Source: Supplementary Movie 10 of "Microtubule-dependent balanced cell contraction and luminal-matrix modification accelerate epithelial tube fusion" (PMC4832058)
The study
In the developing Drosophila tracheal system, a specialised tip cell (fusion cell, FC) leads each branch and pairs with a partner FC to join two tubes. The authors film living embryos to study the cytoskeleton, cell adhesion and secretion in these FCs.

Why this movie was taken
It is part of the description of microtubule organisation in FCs, and images microtubules and the adhesion protein E-cadherin together. No perturbation is mentioned. Top panel: tau-RFP, a microtubule marker (grey). Middle panel: E-cadherin-GFP, marking E-cadherin, a component of adherens junctions (grey). Bottom panel: merge, tau-RFP magenta and E-cadherin-GFP green. The caption describes a horizontal view of the focal plane covering the FC. The printed counter has 46 time points and the clock runs from 0 to 7 min 30 s, about 10 s apart; the file has 138 frames, so time points may be repeated. The driver line is not stated for this movie, and no scale bar is given.

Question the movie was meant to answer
How are microtubules and E-cadherin distributed in the fusion cells, relative to each other and over time?

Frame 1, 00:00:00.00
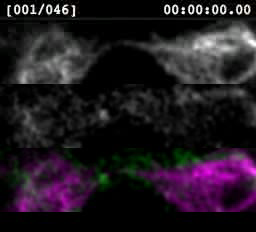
Fusion cells (FCs) lead tracheal branches toward one another. From other work, paired FCs make contact through protrusions and assemble E-cadherin there. This new junction then becomes a site where membrane and secreted cargo are directed, until the two lumens join through the FCs. Microtubules are candidate tracks for that delivery, so the movie asks how the tau-RFP-marked array is arranged around E-cadherin, and whether the two change together over seven and a half minutes.

At the start, two microtubule-rich cell bodies, probably the partner FCs, are still separated by a gap but already linked by a thin process. The cell with the brighter array tapers into this process, which arches toward its partner and carries tau-RFP along its length, so microtubules probably extend into it; which cell made which part cannot be told. Microtubules are densest beside a rounded tau-poor area in that cell, probably the nucleus, while the partner holds a looser meshwork around a similar dark area.

E-cadherin is weak and scattered, except for one compact spot on the bridge near the partner cell. It is plausibly a nascent adhesion between the FCs, suggesting early contact, although a transport vesicle or E-cadherin cluster could look the same in a single frame.

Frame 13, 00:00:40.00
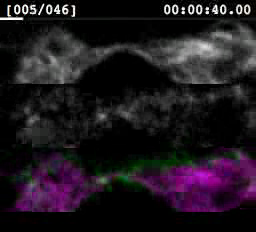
The link between the two fusion cells is filling with microtubules, and E-cadherin is gathering along it. The thin process has become a broader tau-RFP band, continuous from one cell body to the other by 40 s, as expected if more microtubules extend into it or the contacting protrusions widen. A focal shift could contribute, because the tau-poor area in the brighter cell loses its crisp outline over the same seconds.

The E-cadherin spot near the partner cell dims at 10 s but is back at nearly the same place from 20 s onward. That persistence favours an anchored adhesion cluster over a vesicle in rapid transit. A second patch emerges nearer the crest of the link from about 20 s and is elongated by 40 s; it may be new clustering or delivered cadherin, which this movie cannot separate. Both lie on the microtubule-containing link, so tracks are placed to serve the contact, although no cargo is seen travelling along them. A punctum inside the partner cell brightens at 20 s, then weakens.

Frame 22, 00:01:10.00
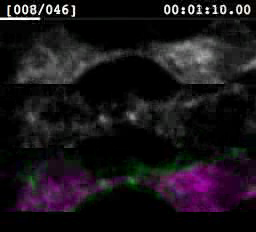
E-cadherin is condensing at the contact between the fusion cells: the patch near the crest of the link, stretched across it at 50 s, becomes a compact cluster by 1 min 10 s, now the brightest E-cadherin spot there. Clustering of cadherin already at the membrane could do this within seconds, though delivery or tilting of the patch into focus is also possible. The first spot stays beside it, so the contact has two discrete foci rather than a continuous junction.

Microtubules still span the link past both foci, but tau-RFP at the crest has fallen by about 40% since 50 s. Both cell bodies also dim over these seconds, by much less, so the crest loses more than the general fading explains and the earlier filling has not progressed steadily. In the brighter cell, the dense array becomes more diffuse; the weakening at its rear cannot be separated from the general fading or a focal change. A fine E-cadherin line sharpens along this cell's upper margin, probably a junction with neighbouring tracheal cells.

The punctum in the partner cell also persists, so its earlier weakening was probably only fluctuation.

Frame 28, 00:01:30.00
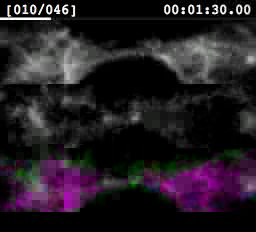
The contact between the fusion cells holds: both E-cadherin foci fade at 1 min 20 s, yet at 1 min 30 s they are again at nearly the same places along the link, with the one at the crest still stronger. Their shared, brief dimming suggests a focal change rather than loss of cadherin, and their persistence fits adhesion clusters anchored at the membrane. They have not merged into a continuous junction.

A new E-cadherin patch comes into view at 1 min 30 s at the rear of the cell whose array was brighter, beside a tau-RFP focus. It is probably this fusion cell's junction with the stalk cell behind it, so cadherin marks the cell's rear as well as its leading contact.

Microtubules remain continuous past both foci. Tau-RFP brightens at the crest and in both cell bodies, and E-cadherin brightens inside the partner, but recorded signal in both markers steps up across the whole field at this time point and the image is coarsely blocked. Neither microtubule assembly nor cadherin delivery can be inferred, and the rounded tau-poor patch now seen in the first cell is too blocky to identify as its nucleus.

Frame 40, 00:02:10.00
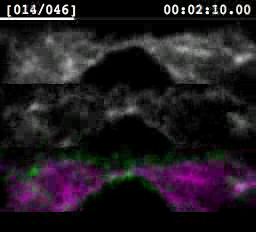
The fusion cells are building up their contact, and its two E-cadherin foci are beginning to join. They are still discrete at 1 min 50 s, but by 2 min signal bridges them, and at 2 min 10 s they form a short, uneven band along the link. Cadherin clustering between the foci, or delivery there, could produce this; so could the contact tilting into the focal plane.

Microtubules remain continuous past this band. In the cell with the previously brighter array, they now appear as streaks running roughly along the branch axis, clear from 1 min 50 s, while a sharp bundle follows the margin that slopes into the link and then blurs at 2 min 10 s. Such alignment could guide cargo toward the junction, although no transport is visible, and a focal shift may reveal some of the streaks.

This cell's rear E-cadherin patch, with its tau-RFP focus, moves toward the contact: their separation falls by about 6% from 1 min 30 s. The space beneath the link also narrows slightly. The cell is therefore probably shortening and the pair drawing together, although tilt could add to this.

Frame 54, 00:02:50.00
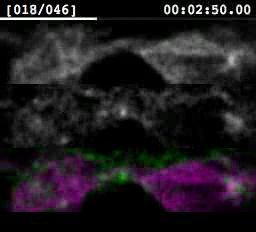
In the cell with the streaked array, microtubules now run lengthwise between two E-cadherin sites: the contact with its partner and the patch at its rear. By 2 min 40 s bundles converge where this cell tapers into the link, and at 2 min 50 s they flank a narrow tau-poor strip along its axis. Their other ends approach a bright tau-RFP focus beside the rear E-cadherin patch, probably the junction with the following stalk cell. Such an array could carry cargo toward either junction or help shape the cell, though neither is shown. A focal shift may have exposed some of it.

The E-cadherin band at the contact holds until 2 min 30 s, then resolves into a compact focus at the crest with weaker speckles toward the partner. Cadherin there is still rearranging or moving through focus rather than settled into a continuous junction.

Microtubules still span the link, but faintly. The rear junction keeps its shorter distance from the contact without gaining further, while the space beneath the link narrows by nearly another tenth even as its outline rounds. The two cells therefore keep drawing together slowly.

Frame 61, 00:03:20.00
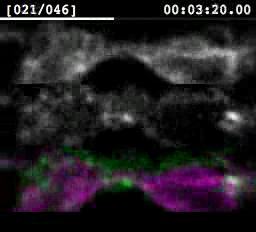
In the cell with the streaked array, microtubules gather into a strong lengthwise bundle that ends near the rear E-cadherin site. The bundle first stands out at 3 min 10 s, and by 3 min 20 s it is brightest where it meets tau-RFP lying across the cell's rear. It weakens toward the contact, while other microtubules follow the tapering margin into the link. Bundling or new growth could produce this within seconds, though the bundle may also have moved into focus; whether it is anchored at the rear cannot be seen.

E-cadherin becomes compact at the rear and its peak brightness nearly doubles over the same interval, so the two change together; whether microtubules deliver cadherin there, or junction and bundle simply share a focal plane, is unresolved.

At the partner contact, the crest focus stays bright and a short cadherin band again extends toward the partner, supporting a persistent adhesion. The partner's microtubules brighten beside the base of the link at 3 min 20 s, too briefly to call polarization.

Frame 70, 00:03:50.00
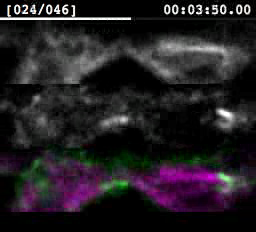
The fusion cell with the streaked array now holds a straighter, more continuous microtubule bundle, which ends against the rear E-cadherin junction. Tau-RFP strengthens along the bundle by 3 min 40 s and reaches farther toward the contact at 3 min 50 s, while the array across the rear fades. Microtubules may be bundling or extending from the junction side, or the bundle may be settling into focus. Tau does not show growth direction, but in the same study's EB1-GFP movie plus-end comets in a fusion cell run mainly toward the branch tip, so much of this bundle probably points its growing ends toward the contact. It fades short of the link, where microtubules along the opposite margin continue instead.

The rear E-cadherin patch opens into a hook, as expected if part of a ring-shaped junction around the stalk lumen is in view; the lumen itself is unmarked.

At the partner contact, cadherin evens out from 3 min 30 s into a short, curved band by 3 min 50 s, probably a continuous stretch of adhesion, although an earlier band broke up again. The partner's brightening at the base of the link has faded, so it was not lasting polarization.

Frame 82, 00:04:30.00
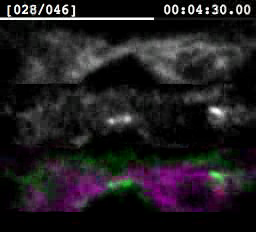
The fusion cell with the streaked array shortens visibly: its rear E-cadherin junction closes about a tenth of its distance to the partner contact between 3 min 50 s and 4 min 30 s, faster than before. Other movies of this study describe contraction of the fusion cells, and that is the likeliest reading here, although tilt could add to it.

The cell also loses its single strong microtubule bundle. The bundle is thin and sharp at 4 min, weakens by 4 min 10 s, and by 4 min 20 s gives way to several curved streaks around a tau-poor area, probably the nucleus. Unbundling could do this, but the nucleus-like area appears as the rear E-cadherin hook loses its lower arm, and in the study's tau movies such a bundle lies beside the nucleus for many minutes, so it has more probably left the focal plane. The hook's bright upper arm persists, and a compact tau-RFP focus remains beside the rear junction from 4 min 10 s.

At the partner contact, the E-cadherin band holds through 4 min 10 s, then sharpens into two foci joined by weaker signal, suggesting uneven clustering within a lasting adhesion. Tau-RFP across the crest strengthens from 4 min 10 s, so microtubules span the contact more visibly.

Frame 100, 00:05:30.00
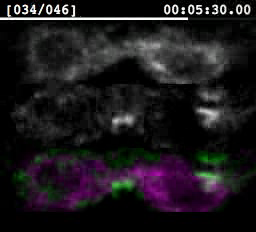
The fusion cell with the streaked array keeps shortening, and microtubules are concentrated at both its ends, beside its two E-cadherin junctions. The rear junction comes another tenth or so closer to the partner contact between 4 min 30 s and 5 min 20 s, and the cell looks shorter and rounder; contraction probably continues, though tilt could contribute.

Tau-RFP persists at the rear junction, while two streaks brighten near the contact at 5 min 20 s and are sharper by 5 min 30 s, one just behind the crest and one along the margin sloping away from it. Bundling or growth toward the contact could produce this, placing tracks for delivery there, but focus is also changing: the partner's microtubules resolve from 5 min into a ring around a tau-poor area, probably its nucleus.

At the contact, the two E-cadherin foci join into a bar by 4 min 50 s that persists, slightly uneven, supporting a stable adhesion. Rear E-cadherin spreads into a broader hook, with a separate patch strengthening at the cell margin.

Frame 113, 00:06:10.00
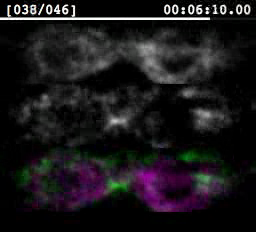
The fusion cell with the streaked array now carries its densest microtubules on the side facing its partner. The two streaks near the contact blend from 5 min 50 s into a broad tau-RFP concentration just behind the crest, continuous with a curved band around a tau-poor area, probably the nucleus. Bundling or growth toward the contact could produce this bias, but that area opens up over the same seconds, so a focal shift probably exposes part of it. Tau-RFP persists more weakly beside the rear junction.

E-cadherin at the contact keeps its bar through 6 min, then peaks at its centre with faint arms flaring toward both cells at 6 min 10 s. The arms may be the contact's edges coming into view, but one time point cannot show remodelling. The rear hook blurs into a diffuse patch, more likely tilt or defocus than junction loss. The two junctions stop approaching and shift together, so the evidence for continued cell shortening weakens.

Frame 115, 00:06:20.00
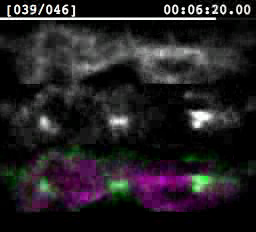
The fusion cell with the streaked array shows a lengthwise microtubule bundle again, running beside the probable nucleus from just behind the partner contact to the rear E-cadherin junction. In the same 10 s, rear E-cadherin sharpens from a diffuse patch into a bright, compact site, and a third focus appears toward the far end of the partner cell, probably that cell's own junction with its stalk. This gives the pair the three-site pattern, two outer junctions and one shared contact, that the study's other E-cadherin movie of fusion cells also shows. E-cadherin at the contact is a short bar without the flared arms.

Recorded signal in both markers also steps up by nearly half across the field at this time point, with coarse image blocking, so most of the brightness gain is not biological. The partner's outer site gains more than that step, and the partner's nuclear outline is lost, which fits a focal shift better than coordinated assembly. Bundle and junctions thus probably lie near one plane along the branch axis, where microtubules could serve both ends of the cell, though no transport is visible. The rear patch's earlier blurring was therefore probably defocus, and the bias of microtubules toward the partner was not lasting polarization. In the partner, microtubules follow the margin sloping into the link.

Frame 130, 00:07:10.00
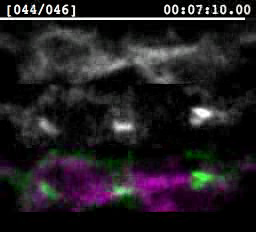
Both fusion cells now direct microtubule bundles toward the E-cadherin at their shared contact. In the partner, the bundle along the margin sloping into the link sharpens and reaches the crest by 6 min 30 s, then persists. In the opposite cell, the lengthwise bundle lasts through the whole interval, running from just behind the contact toward its rear junction. By 7 min the two bundles form a nearly continuous path, with the cadherin bar where they meet at 7 min 10 s. This arrangement could bring cargo to the contact from both sides, although tau-RFP reveals neither polarity nor transport.

E-cadherin stays at the contact and both outer junctions, so these are probably stable adhesions. The stronger rear site resolves into two unequal arms, consistent with part of a ring around the stalk lumen. The three sites now keep nearly constant spacing, with the rear junction only slightly closer to the contact, while the space beneath the link keeps shrinking, so shortening is slow here. The bundle's persistence means it is a lasting structure once in the focal plane, though the partner's reappearing tau-poor area suggests focus still drifts. No lumen joining can be judged.

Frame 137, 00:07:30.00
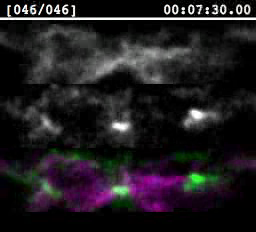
The two fusion cells end the movie joined by a microtubule path that runs through their contact. By 7 min 20 s the partner's sloping bundle and the opposite cell's lengthwise bundle meet without an obvious gap, and the E-cadherin bar sits at that meeting point, brighter than at 7 min 10 s. Cadherin clustering or local delivery could strengthen it, but so could better focus. At 7 min 30 s the bar remains compact while both bundles look fainter and softer, so the contact outlasts fluctuations in the array.

E-cadherin also persists at both outer junctions. The stronger rear site keeps its bright upper arm as its lower arm dims; the partner's outer site weakens and looks forked, probably through tilt or focus.

Over the whole movie, the adhesion sites persist but move together: the outer two are about 30% closer than at 1 min 30 s. The initially longer cell has lost nearly 40% of its rear-to-contact length and its partner less, leaving the contact midway. The pair has probably contracted while microtubules repeatedly rearranged, or moved through focus, between the junctions. This layout suits delivery to the contact from both cells, or balancing of their contraction, but force, cargo transport, microtubule polarity and lumen fusion remain unshown.

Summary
Fusion cells (FCs) lead tracheal branches, adhere to a partner through E-cadherin, and in other work form actin and microtubule tracks along which the lumens are joined (PMC5028017). Here, two probable FCs begin linked by a thin microtubule-containing process with one E-cadherin spot (0 s). The link fills with tau-RFP by 40 s, and a second E-cadherin focus appears at its crest. The two foci persist (1 min 30 s), join, partly separate, form a curved band (3 min 50 s), and end as a compact, bright bar (7 min 30 s). Meanwhile the pair shortens: the outer E-cadherin sites, probably the stalk-cell junctions, come about 30% closer and the space beneath the link nearly closes. One FC shows a lengthwise microtubule bundle reaching its rear junction, as at 3 min 50 s. By 7 min 20 s bundles from both cells meet at the contact. Drifting focus and two field-wide brightness steps (1 min 30 s, 6 min 20 s) exaggerate some changes. Lumen joining is not visible.

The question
The movie answers partly. E-cadherin is concentrated at the FC–FC contact and near the outer ends of the pair, with weaker signal along the cell margins. Microtubules fill the cell bodies, pass through the link, and bundle between junctions. The frame at 3 min 50 s shows a bundle ending at the rear junction; 6 min 10 s shows microtubules dense just behind the contact; 7 min 30 s shows bundles from both cells converging on the E-cadherin bar. Over time, contact E-cadherin condenses and the E-cadherin sites move together. The bundle is seen from about 3 min to 4 min 10 s and again from 6 min 20 s; its absence between coincides with the probable nucleus coming into view, so it may have left focus. Tau-RFP reveals neither polarity nor transport, so cause remains open.

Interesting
First, the pair probably contracts. From 1 min 30 s to 7 min 30 s the initially longer cell loses nearly 40% of its rear-to-contact length and its partner less, leaving the contact midway. Shortening is fastest from about 3 min 50 s to 5 min 20 s. In the study's control movie 13 the outer junctions close almost completely within about four minutes, so this pair is probably still part-way. Caption 7 reports that FCs fail to contract when myosin is inhibited, and caption 13 that microtubule inhibition unbalances contraction. Confidence is fairly high for shortening, moderate for its extent, since tilt could contribute. Volumetric imaging with a membrane marker would settle that; severing microtubules in only one FC would test the balance.

Second, contact E-cadherin condenses from separate foci into one bar, about a third narrower at the end than at 3 min 50 s. Caption 7 says the junction marker p120ctn gathers at the FC interface but not into a spot when myosin is inhibited, so contraction may help condense it; clustering and delivery are other routes. Condensation is fairly certain, its mechanism is not. Photoconverting contact E-cadherin, with and without myosin inhibition, could separate them.

Third, the bundle ends beside the rear junction, where a tau-RFP focus often sits. That junction may anchor or nucleate microtubules. In the study's EB1-GFP movie, comets in a fusion cell run mainly toward the branch tip, as expected if many minus ends lie rearward. Confidence is moderate, since bundle and junction may simply share a focal plane. γ-tubulin or Patronin localization, followed by their depletion, would test anchoring.

